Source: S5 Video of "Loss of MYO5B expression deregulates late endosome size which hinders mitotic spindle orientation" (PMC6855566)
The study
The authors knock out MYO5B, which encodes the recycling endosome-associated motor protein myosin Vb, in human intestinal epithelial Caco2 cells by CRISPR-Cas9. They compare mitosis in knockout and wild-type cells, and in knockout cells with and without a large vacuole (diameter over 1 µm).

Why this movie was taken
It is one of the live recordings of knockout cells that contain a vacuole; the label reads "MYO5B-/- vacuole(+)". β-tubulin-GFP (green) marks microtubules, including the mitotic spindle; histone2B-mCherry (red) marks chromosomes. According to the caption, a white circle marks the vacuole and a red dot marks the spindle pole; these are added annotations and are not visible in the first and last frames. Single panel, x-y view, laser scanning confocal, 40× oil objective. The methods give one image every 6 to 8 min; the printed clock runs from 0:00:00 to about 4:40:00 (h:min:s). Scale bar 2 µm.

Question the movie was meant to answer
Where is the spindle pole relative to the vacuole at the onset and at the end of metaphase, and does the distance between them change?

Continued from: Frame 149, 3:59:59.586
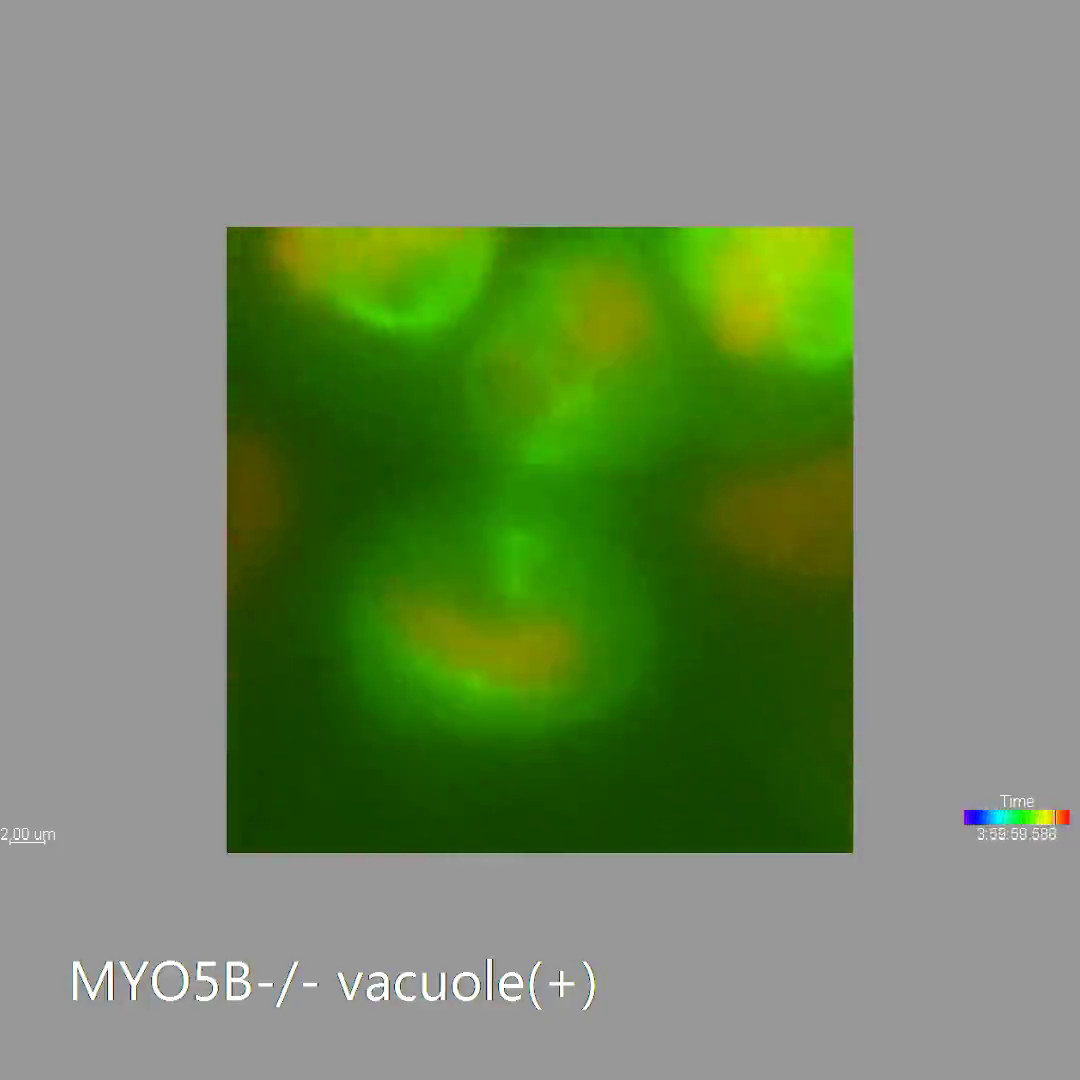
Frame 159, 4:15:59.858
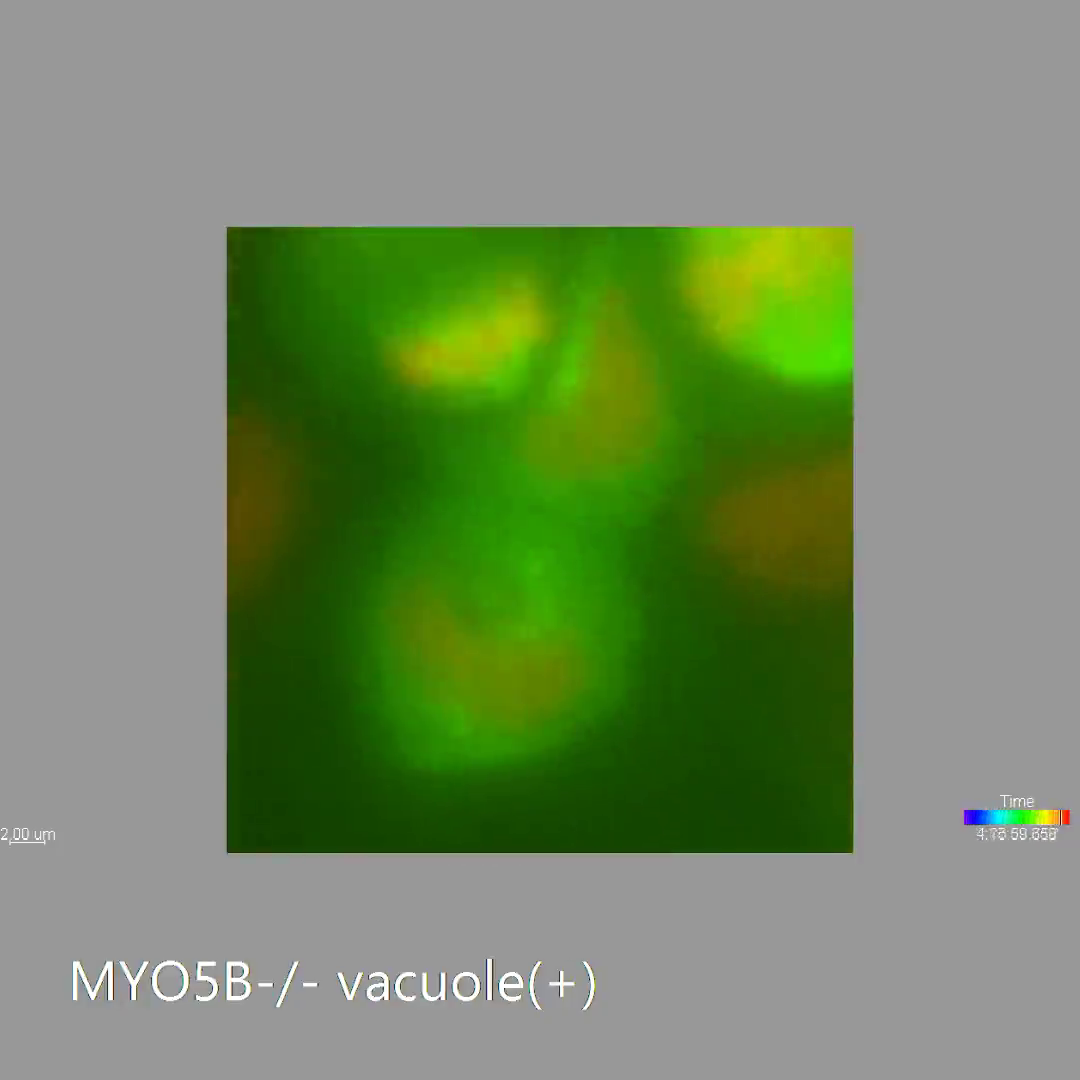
The daughters are leaving mitosis: their chromatin is re-forming interphase-like nuclei as they begin to spread. Histone2B-mCherry becomes larger, dimmer and smoother, consistent with decondensation and nuclear reassembly. In the far daughter, the two patches give way to a single wedge-shaped nucleus by 4:08, so they were probably parts of one folded mass rather than missegregated chromosomes. The other nucleus remains curved.

The β-tubulin-GFP bundles at the waist fade to a weak remnant, which fits midzone microtubule disassembly or midbody defocus. The daughters press closer and the waist looks less pinched, probably through spreading. Furrow regression cannot be excluded, though the nuclei stay apart, and abscission is not visible.

The second neighbour, whose centrosome appeared near 2:08, probably enters anaphase between 4:08 and 4:16. Its chromosome band jumps about 6 µm toward its spindle end and lands beside the wedge-shaped nucleus, leaving a dimmer tubulin zone behind, though the sister set would lie outside the field. Its metaphase lasted roughly 1 h 45 min. The bright neighbour's plate has turned sharply since 3:52 but stays single. The vacuole remains untraceable.

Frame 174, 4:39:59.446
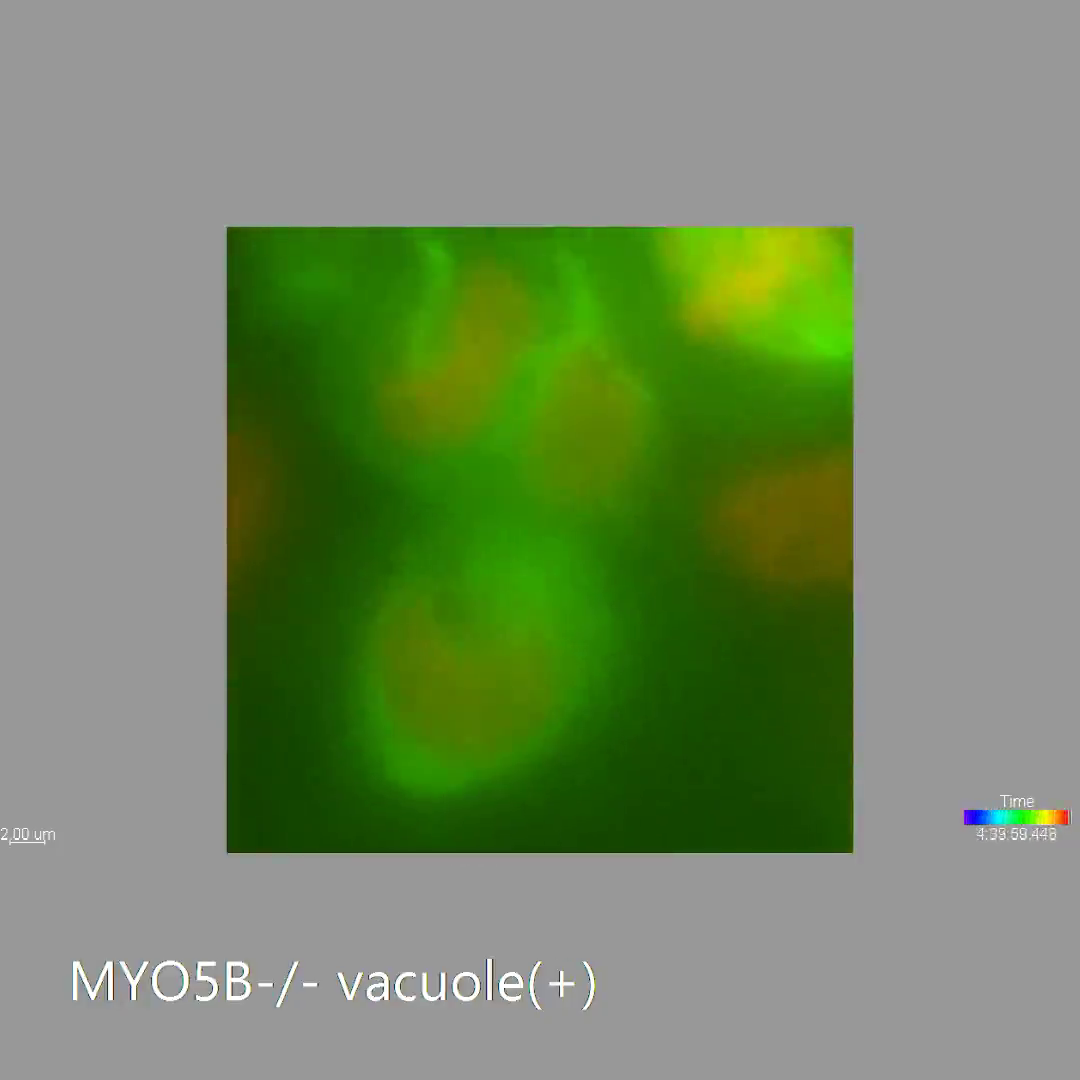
The daughters are settling into interphase as separate cells. Their histone2B-mCherry nuclei enlarge and round: the wedge becomes an oval by 4:40, and the crescent fills in, leaving only a notch toward its sister. This supports normal reassembly of one main nucleus per daughter, though small fragments could escape detection. β-tubulin-GFP forms curved strands beside the oval nucleus, probably a regrowing interphase array. The midbody can no longer be traced, so abscission remains unproven.

The second neighbour confirms its suspected anaphase. By 4:24 its chromatin curves around the end of a straight tubulin bundle, probably central spindle running toward an out-of-field sister; by 4:40 it is a larger, dimmer curved nucleus beside the target's oval one, consistent with telophase or early interphase. The bright neighbour still has an undivided band, at least 3 h 40 min after its plate became clear.

The target cell's pole sat at the vacuole border early in metaphase and about 5.5 µm from its centre later by the authors' marks, but the unmarked vacuole leaves the final distance unresolved. Long metaphases in neighbours, whose vacuole status is unknown, prevent attributing the delay to the vacuole from this movie alone.

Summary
Centrosomes build a bipolar spindle, microtubules align chromosomes at its equator, and checkpoint satisfaction normally permits chromatid separation. This movie follows that sequence in a Caco2 cell lacking myosin Vb and carrying a vacuole beside its nucleus. The cell was in interphase at 0:00. Tubulin foci, probably centrosomes, appeared by 0:40 and 0:56, and the nuclear envelope seemed to break down near 1:04. By 1:12 the cell had a bipolar spindle and a chromosome band. Over the next two hours and more the plate turned about 65° in all, mostly in one direction, sweeping the vacuole-side pole up to the vacuole and then past it. Between 3:28 and 3:44 it swung back about 30° and the spindle lengthened to about 14 µm. Metaphase lasted about 2.5 hours. Chromosomes probably began separating near 3:44 and lay in two sets about 16 µm apart at 3:52. The waist narrowed by 4:00, and interphase-like nuclei re-formed by 4:40, though abscission was not seen. One neighbour entered anaphase by 4:16; the bright neighbour never did.

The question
The movie answers this partly. At metaphase onset (1:12) the vacuole-facing pole lay about 4–5 µm from the vacuole's centre. At 1:20–1:36 the authors' marks placed it at the border, 3 µm from the circle's centre; the tubulin-poor patch itself gives about 4 µm at closest approach and 5–5.5 µm by 2:08, after which the patch cannot be traced. At 3:12–3:28 the marks put the pole about 5.5 µm from the centre and 3 µm from the border. The distance therefore changed by a few micrometres: close early, farther late, which argues against a rigid, permanent attachment. At 3:44 the pole would be back near the border if the vacuole had not moved, but it was unmarked, so the last metaphase distance is unresolved. Each set of marks stays fixed over several time points, and the late circle has no independent support in the tubulin signal. Distances are x-y projections, and one cell cannot show causation.

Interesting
1. Metaphase was long here (about 2.5 hours). In the same paper's movies it lasted about 25 minutes in a wild-type cell, about 1 hour in a knockout cell without a vacuole, about 50 minutes in another vacuole-bearing cell, and over 5 hours in a third. Here one neighbour took about 1 h 45 min and the bright one kept its plate for at least 3 h 40 min. A vacuole therefore does not always bring a long metaphase, and a knockout effect or light stress is possible; strong illumination alone prolongs mitosis in human cells (PMC10620154). The durations are clear; the cause is unknown. Compare many cells under identical illumination, image Mad2 at kinetochores, and briefly inhibit Mps1.

2. At 3:52 one chromatid set occupied the x-y position where the vacuole lay at 0:00. The vacuole may have moved, lain above or below, shrunk or fragmented. The overlap is fairly clear; its explanation is a guess. Three-dimensional imaging with a vacuole-membrane marker would tell, and show which daughter inherits it.

3. The spindle rotated about 65° before swinging back. The vacuole-free knockout plate turned about 20° in its hour, a similar average rate, so the large total here may simply reflect the long metaphase. Unbalanced cortical pulling, perhaps altered by the vacuole or by lost recycling-endosome traffic, remains possible. The motion is clear despite possible tilt; the mechanism is speculative. Image NuMA and dynein, sever astral microtubules by laser, and re-express MYO5B.

